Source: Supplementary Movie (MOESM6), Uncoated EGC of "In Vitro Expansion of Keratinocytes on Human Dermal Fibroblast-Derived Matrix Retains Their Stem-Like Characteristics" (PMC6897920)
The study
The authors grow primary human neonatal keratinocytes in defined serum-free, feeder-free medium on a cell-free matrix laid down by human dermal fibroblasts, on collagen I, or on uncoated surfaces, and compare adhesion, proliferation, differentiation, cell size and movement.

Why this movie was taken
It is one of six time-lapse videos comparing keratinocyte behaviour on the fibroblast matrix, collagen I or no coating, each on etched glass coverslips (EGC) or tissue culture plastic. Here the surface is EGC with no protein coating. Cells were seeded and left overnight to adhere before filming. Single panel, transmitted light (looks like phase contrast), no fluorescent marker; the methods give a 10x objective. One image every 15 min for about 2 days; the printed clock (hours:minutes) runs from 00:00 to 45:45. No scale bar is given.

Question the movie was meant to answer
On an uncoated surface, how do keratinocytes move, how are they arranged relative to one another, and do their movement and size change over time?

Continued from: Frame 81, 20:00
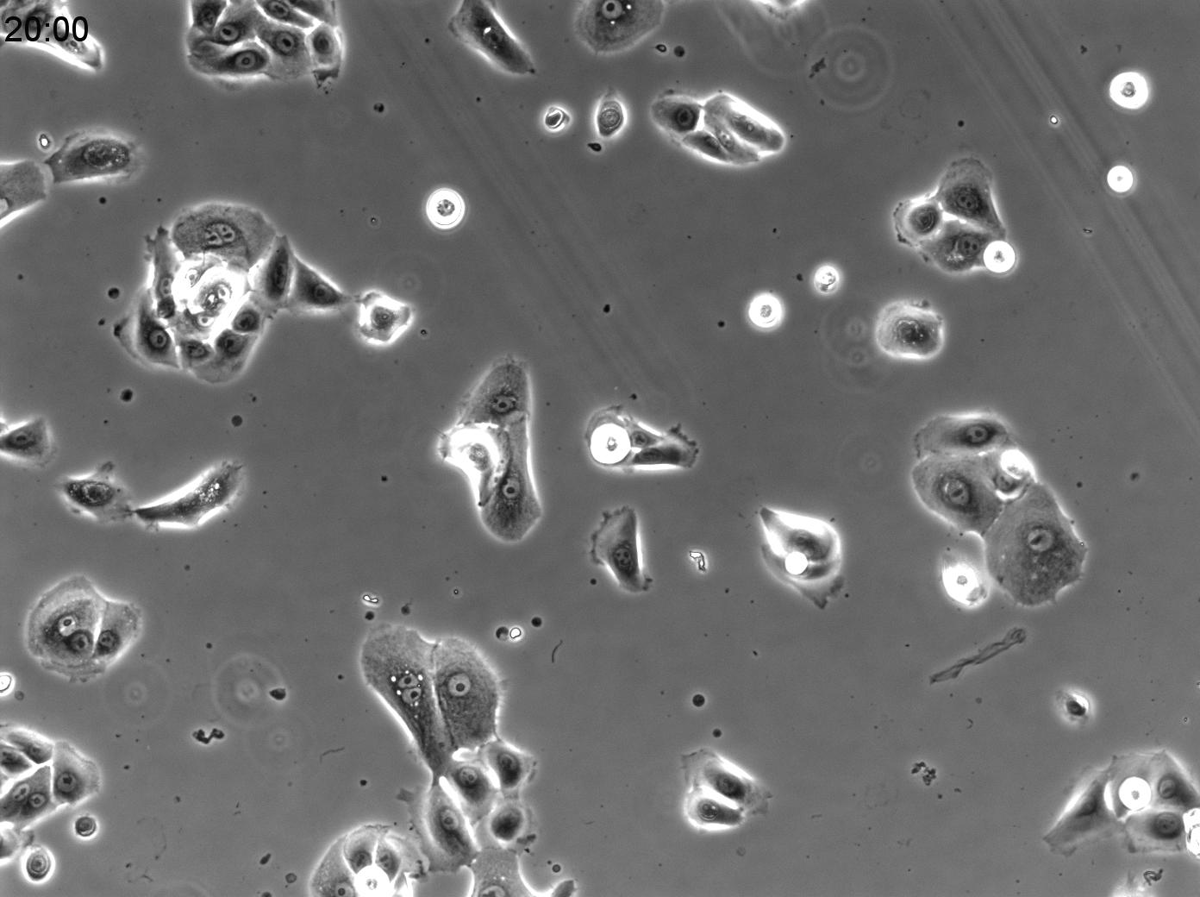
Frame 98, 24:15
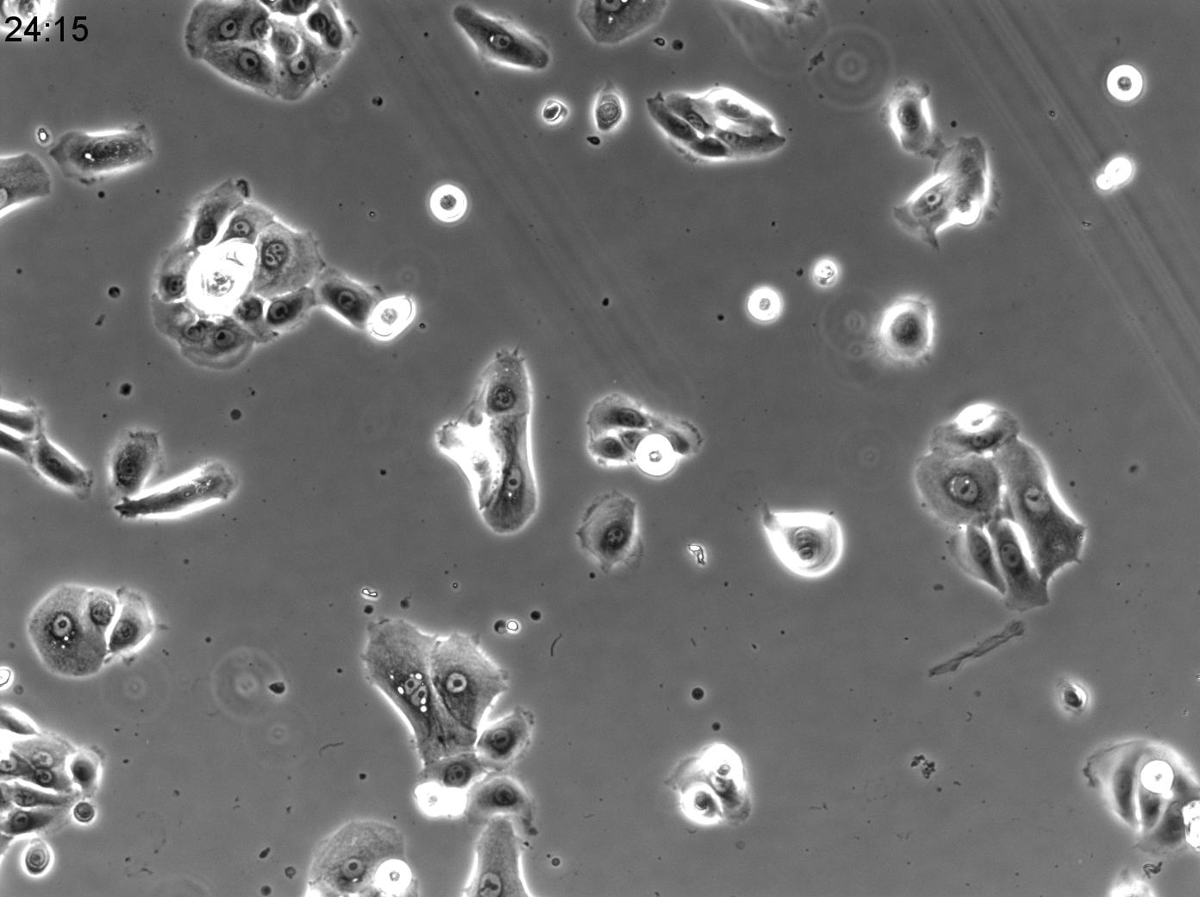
The keratinocytes exchange members between groups while some divide, so each group is a changing set of partners. In the right-hand group, the top cell stretches outward by 22:00, then apparently rounds its broad neighbour's flank. Meanwhile the lower-centre-right pair splits: one cell slides off its partner at 21:30, bridges the gap at 22:45 and has probably joined that group by 23:30. Two spindle cells now lie beneath the broad cell, while the largest cell has narrowed markedly. This tempers my link between great size and rigidity: it still reshapes without travelling far.

The tall, bright cell that came away from this group now leaves it altogether. Between 23:00 and 23:15 it covers at least three of its own lengths, faster than the earlier solitary migrant, and by 23:30 it has lodged on a pair below the lower-centre-right cell. Such a jump suggests drifting or rolling on a very weak grip.

In the upper-centre group, a cell rounds at 20:45, is a doublet at 21:00 and gives two small cells by 21:45, a likely division. The sphere towed to the upper-right trio moves with those cells, supporting weak grip on glass. Their upper partner thins its contact and separates by 22:45. The binucleate cell's vesicles grow more prominent.

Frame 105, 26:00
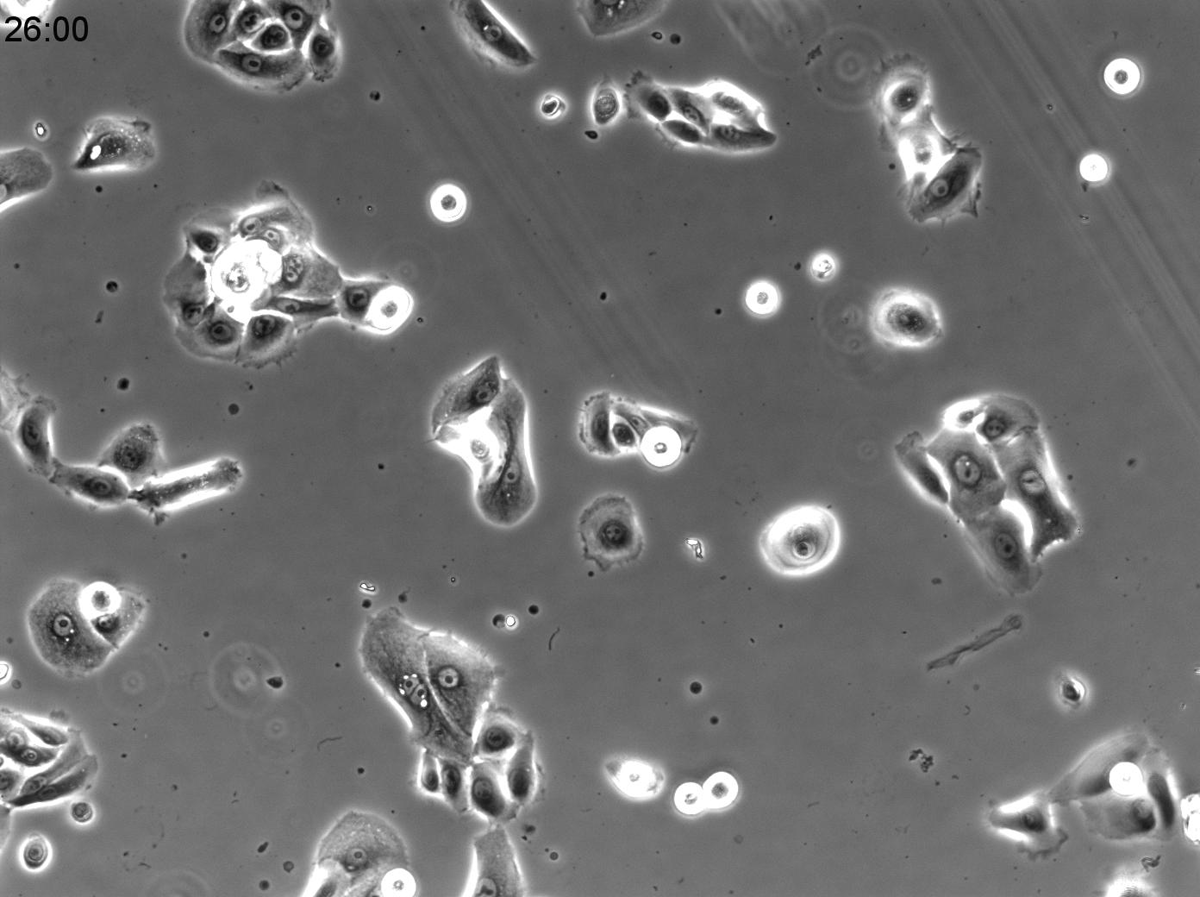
The keratinocytes use the same shape changes for several ends here: division, retraction and travel. Beneath the binucleate cell and its large neighbour, a bright sphere flattens from 24:30, and by 25:30 the small cells there appear to have risen from four to five, so it probably divided. In contrast, the isolated spread cell near the upper-right trio only draws in partly, most at about 25:15, and is broad and oval again by 26:00, a brief loss of grip without mitosis.

Contacts are again remade. The detached upper-right partner rejoins by about 24:45, and a cell from the left edge bridges to the neighbouring pair. In the right-hand group, a spindle cell fans outward by 25:00 and shifts to the broad cell's flank without leaving. The lower-right group sends out a cell that shrinks by 25:45, then respreads beside it.

The tall cell that lodged on the pair below the lower-centre-right cell passes across its hosts and comes off the far side at 25:30–26:00. By 26:00 both hosts have shrunk into two touching spheres. Each was a separate, spread cell before, so this looks like shared retraction, perhaps caused by the passing cell's pull.

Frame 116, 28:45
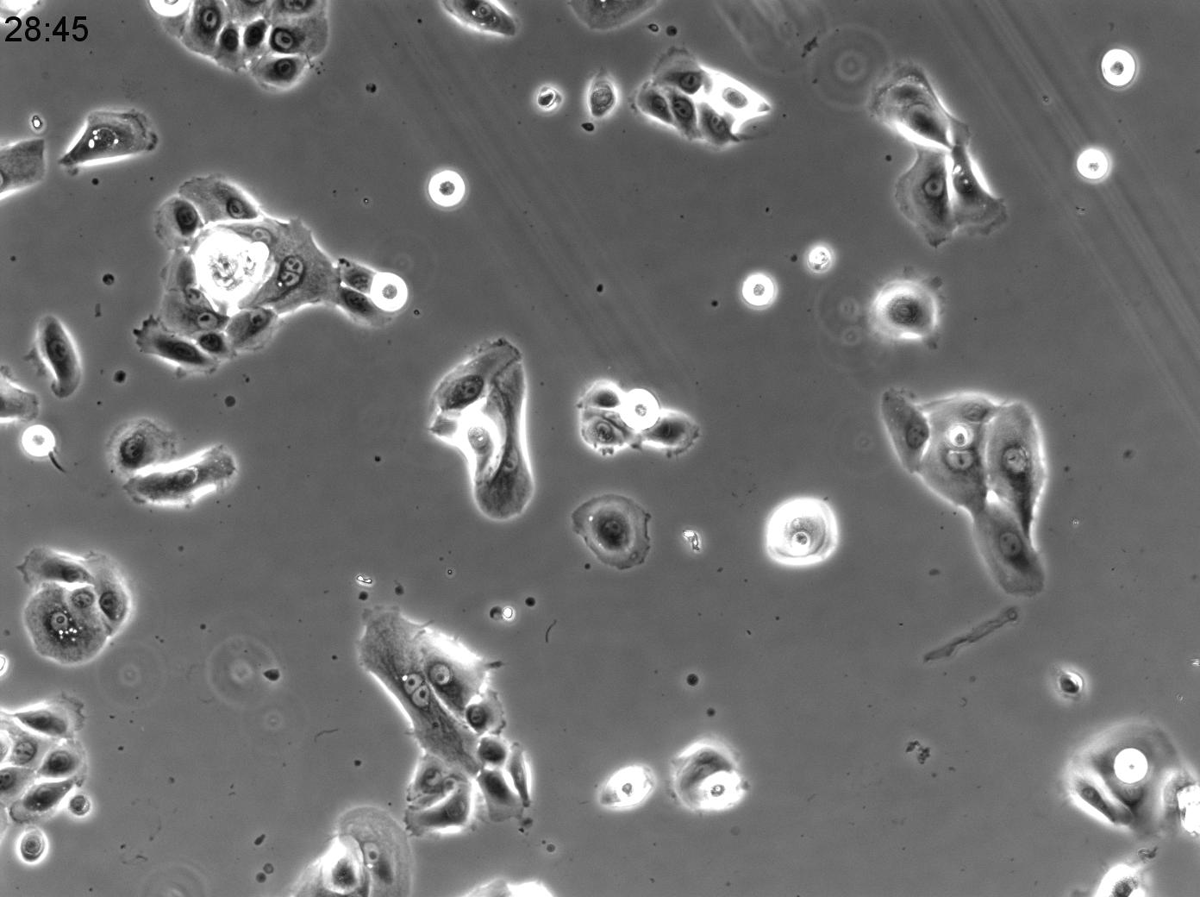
The keratinocytes are dividing in a burst while their groups keep loosening and resealing, so bare glass does not stop the cell cycle in cells that hold neighbours. The clearest case is at the left-hand island's lower edge: a spindle cell rounds from 27:30, is a bright sphere at 27:45, and by 28:15 two cells of unequal apparent size lie there. Above the lower-left group's vesicle-bearing broad cell, a sphere is replaced by two small cells by 26:30. The island's bridge gains a small cell by 27:00, and a sphere beside the binucleate cell's large neighbour gives way to small cells by 27:45; both are probably divisions.

The left-edge chain breaks up: one cell leaves by 27:00, and another peels off the remaining pair by 28:15. At 28:30–28:45 a sphere trailing a thin fibre lies where that second cell was, so it has probably rounded up.

The two retracted spheres respread in turn, one by 26:30 and the other by about 27:30, which confirms a temporary loss of grip. The right-hand group closes its internal gap by 28:45.

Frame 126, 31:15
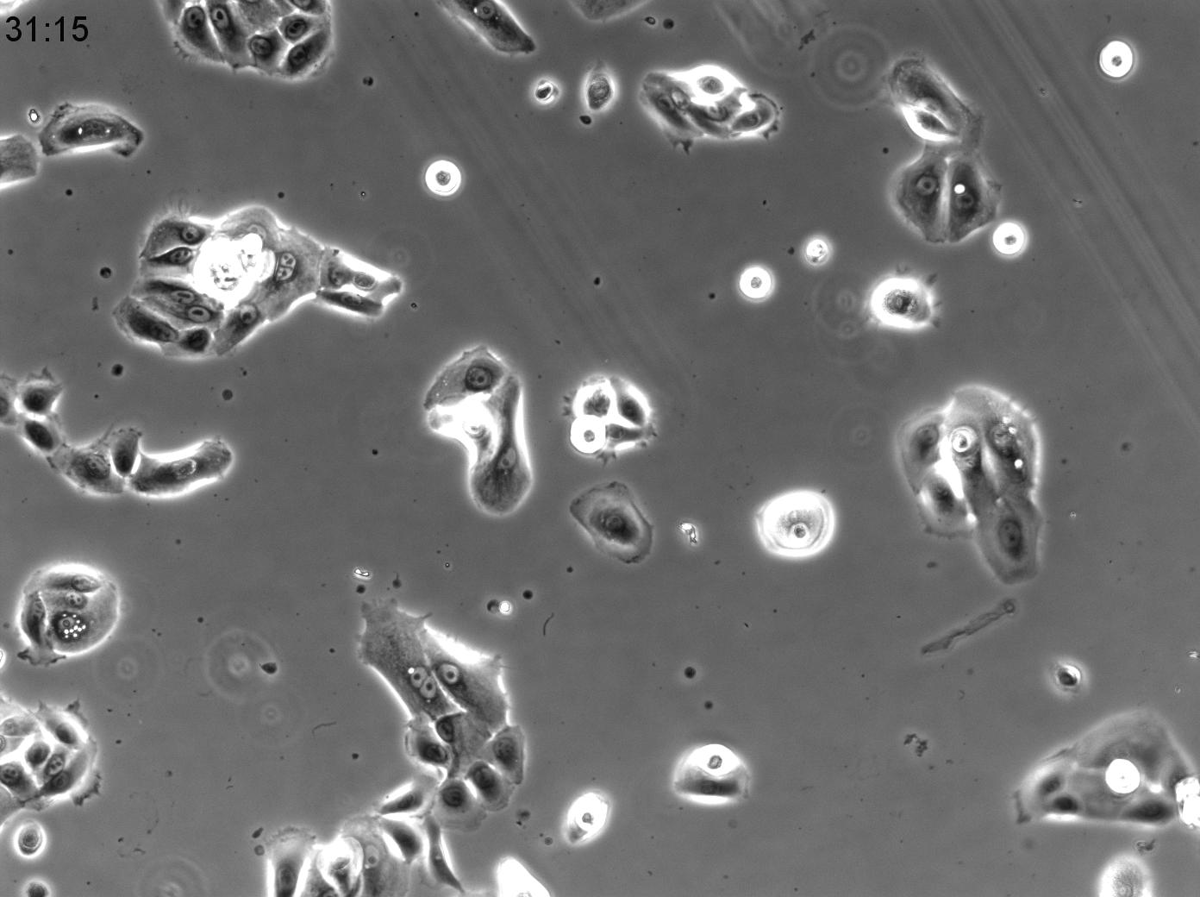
The keratinocytes are pulling their groups together by joining ends and turning as units, and daughters help to fill the gaps. Beneath the binucleate cell, the small cells spread downward until spindle cells link them to the bottom-edge group by 31:15. A sphere at that junction at 30:00 is replaced by flattened small cells by 30:30, possibly a division. At the left edge, the fibre-trailing sphere has become two cells by 29:15, one of which wedges into the neighbouring pair by 30:00; another chain cell is a sphere at 29:45 and probably two by 30:15. The chain then re-forms by 30:45 and reaches that pair.

The central cluster apparently rotates anticlockwise: its attached sphere moves from the top to the lower left while the outlying cell is drawn in. The sphere lay on the left at 20:00, so it has gone about once round in eleven hours. Coordinated crawling with intact junctions probably drives this, and the sphere's long rounding argues against mitosis.

In the lower-right group, an extended cell rounds by 30:00, looks double at 30:30–30:45 and respreads by 31:15, a likely division. An isolated upper-right sphere shifts abruptly toward the trio between 29:30 and 30:00, confirming poor grip; an unseen tether or fluid drift could explain it.

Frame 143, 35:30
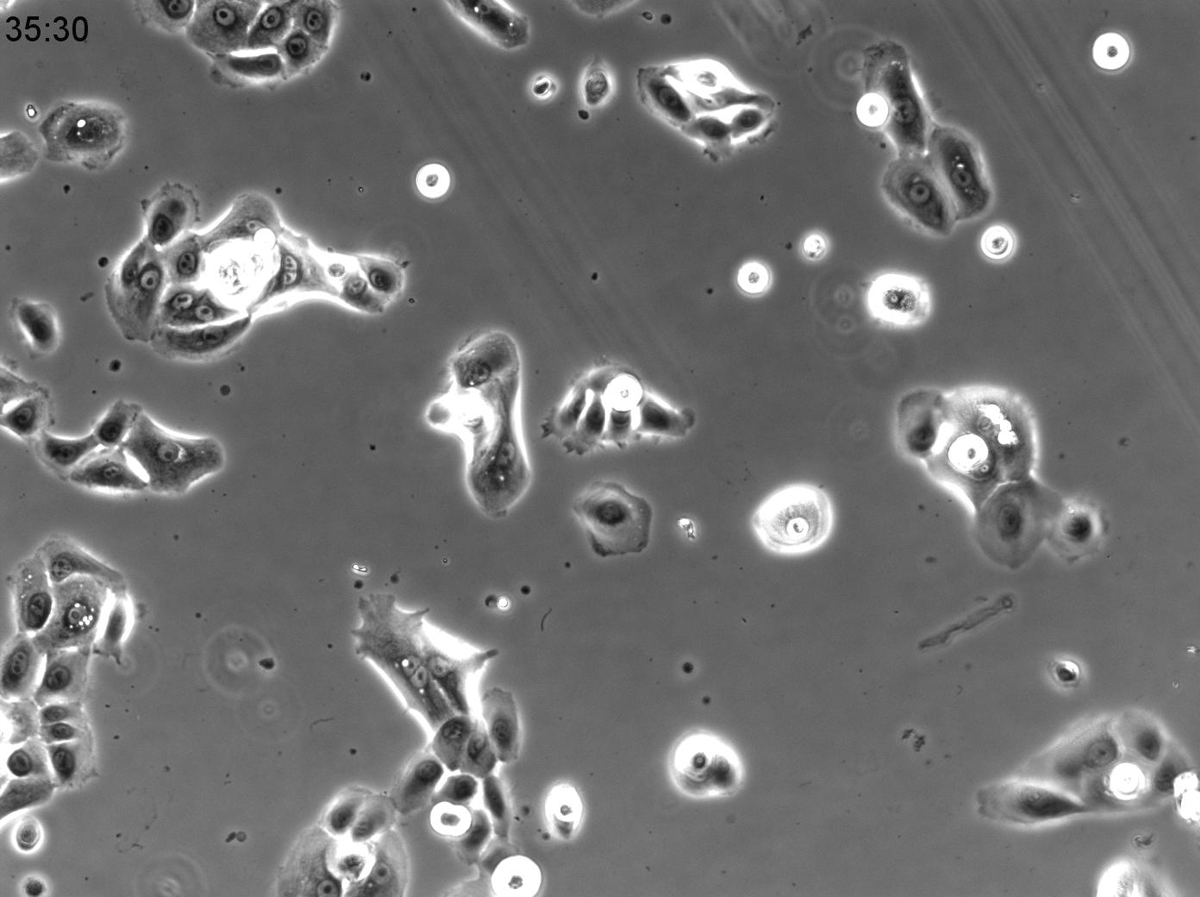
The keratinocytes are merging groups and sliding along one another without losing contact, which suggests their junctions can be remade as cells crawl. At the left edge, cells from the group with the vesicle-bearing cell and from the one below first touch at about 32:30 and are continuous by about 34:45. In the right-hand group, a spindle cell slides down the flank by 32:45, rounds the lower tip at 33:30 and settles on the opposite side by 35:30, still attached. The broad cell there barely travels but gains bright vesicles, again suggesting stress or differentiation.

The central cluster keeps turning anticlockwise: its sphere passes along the bottom and reaches the top by 34:45, so it rides as a passenger on crawling neighbours.

Rounding has two meanings here. In the packed lower-left group a cell is a sphere at 32:15 and small cells replace it by about 32:45, so division continues; another cell below the binucleate cell has just rounded. The island's bridge cell is rounded from 32:45 for about two hours with three nuclei on the bridge before and after, which is retraction, not mitosis. The isolated cell near the upper-right trio also grows taller and brighter without moving. The binucleate cell's large neighbour narrows. One left-edge cell detaches by 34:00, touches the chain again at 34:45 and separates.

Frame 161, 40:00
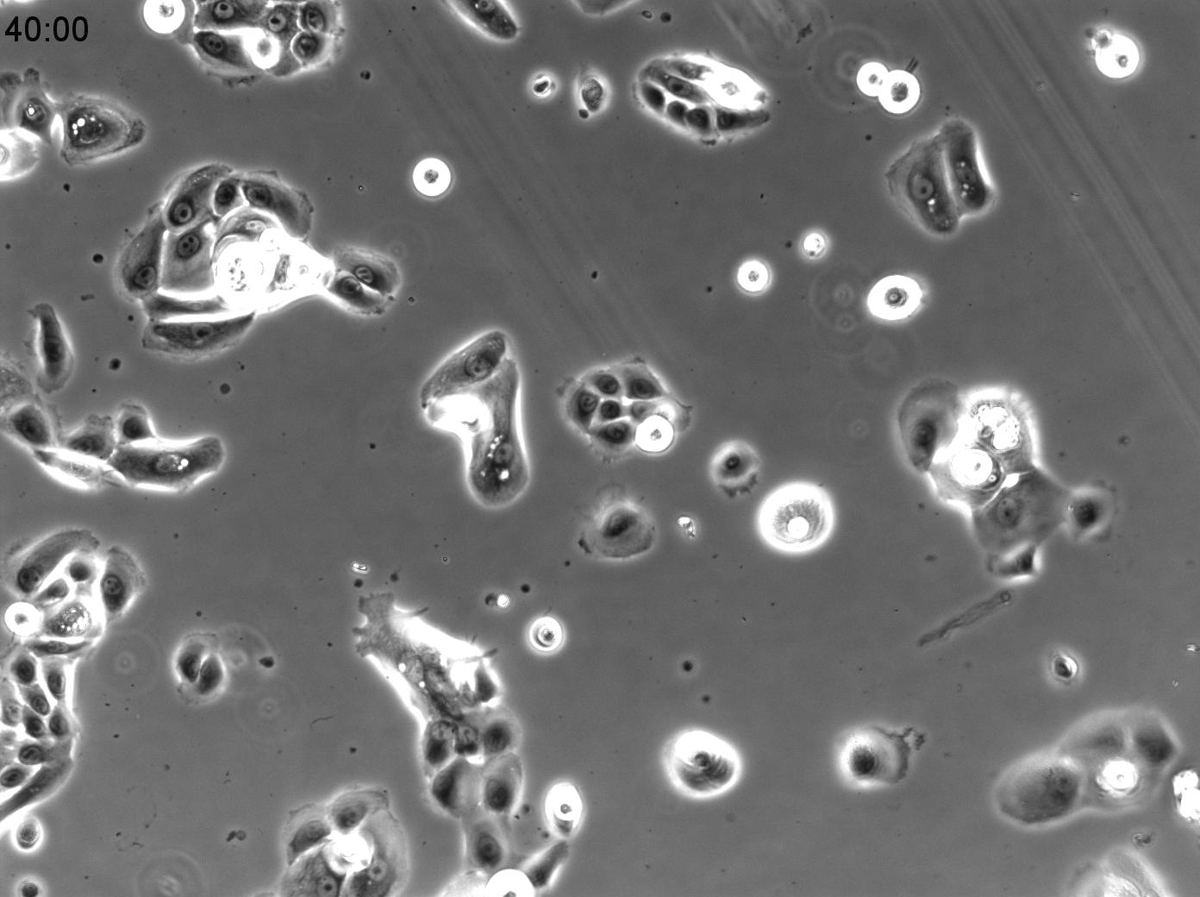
The keratinocytes are still dividing late in the movie, and some of the cells lose their neighbours around the time they round. The end cell of the right-hand group is spread at 37:00, a sphere at 37:45, a bright doublet at 38:30 and two small cells by 39:15, a convincing mitosis. A flank cell of the vesicle-bearing cell's group stretches out at 36:15 and is gone from it by 36:30, when a sphere lies alone nearby; this is a doublet at 37:15 and two paired cells by 37:45, so the flank cell almost certainly detached and divided. The upper-centre group divides in a bout: spheres at 38:00 and 38:45 each give small cells by 39:30. More small cells pack the left-edge group.

In the central cluster, the sphere now travels clockwise from top to lower right, so the anticlockwise turning was not a fixed direction. A second sphere beside it at 38:00 is a doublet by 38:30; one probable daughter crawls out and is free by 40:00. A lower-right cell stretches at 38:30 and stands free by 39:15, while the strand beneath the binucleate cell loses its bottom-edge link.

The upper-right trio's top cell retracts at 39:30 and is a sphere beside its passenger by 40:00, leaving two neighbours; mitosis or lost grip could explain it.

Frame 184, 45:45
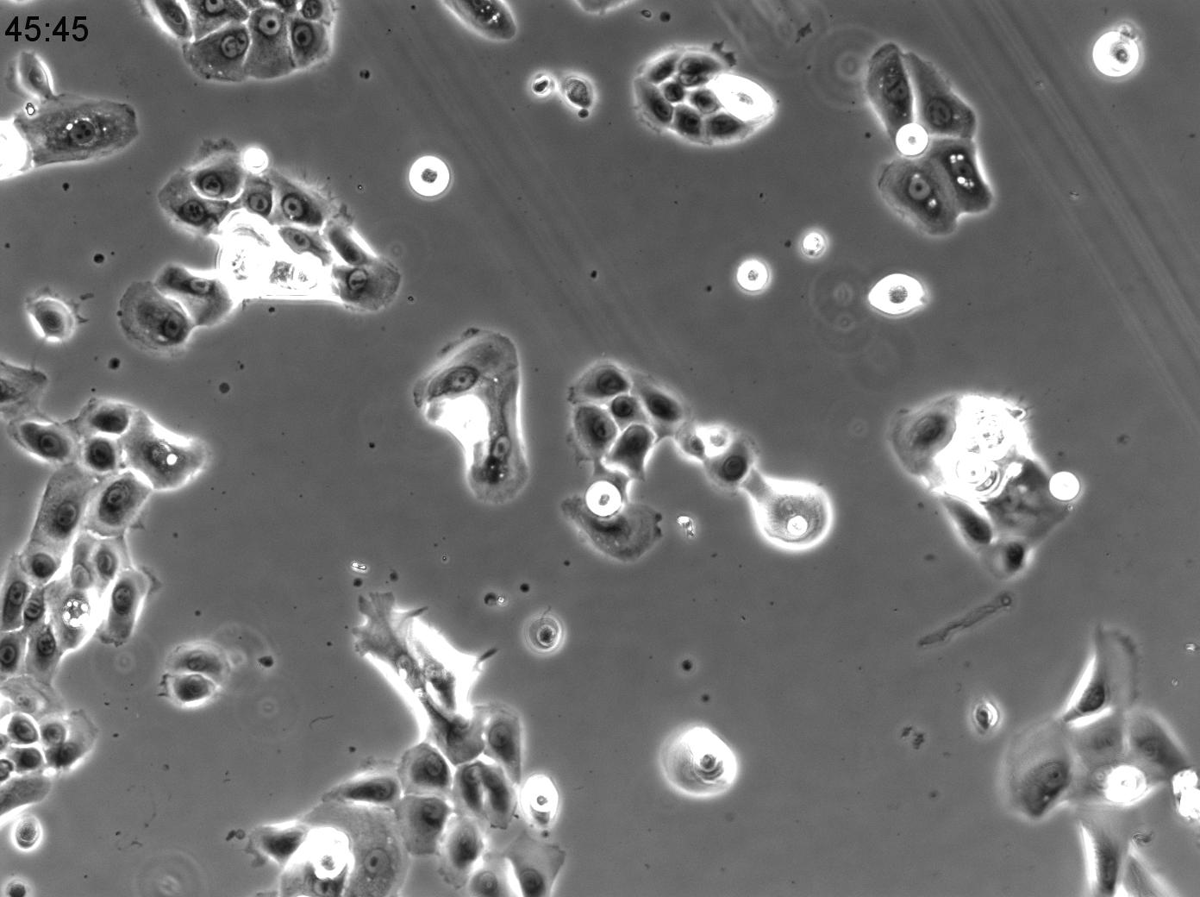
The keratinocytes end the movie by linking up: groups that had shed cells now touch again and fuse. The central cluster draws in the flattened cell below it by about 42:00 and reaches the small cell beside it by 43:45. By 45:45 the large round cell next to that one has become a teardrop, so it resists a pull and grips the glass, unlike the towed spheres. The cell linking cluster and small cell is itself a sphere at 45:15 and a doublet at 45:30, a likely division that thins the link just made. At the left edge, the chain and the packed group form one strand by 43:00, and the strand beneath the binucleate cell rejoins the bottom-edge group.

In the upper right, the rounded cell is replaced by two spread cells that settle against their neighbours, so mitosis now looks likelier than lost grip. The upper-centre colony gains small cells after a sphere at 42:45. The free lower-right cell stretches at 41:00 and has apparently rejoined its group by 42:00. A loose sphere, still separate at 45:15, comes to rest on the right-hand group by 45:30, so it is an arrival and not a rounding member.

Overall, keratinocytes on bare glass move, divide and cohere, but loosely and unevenly. Small, probably newly divided cells fill the groups, while broad, vesicle-bearing cells barely travel; widespread enlargement is not evident.

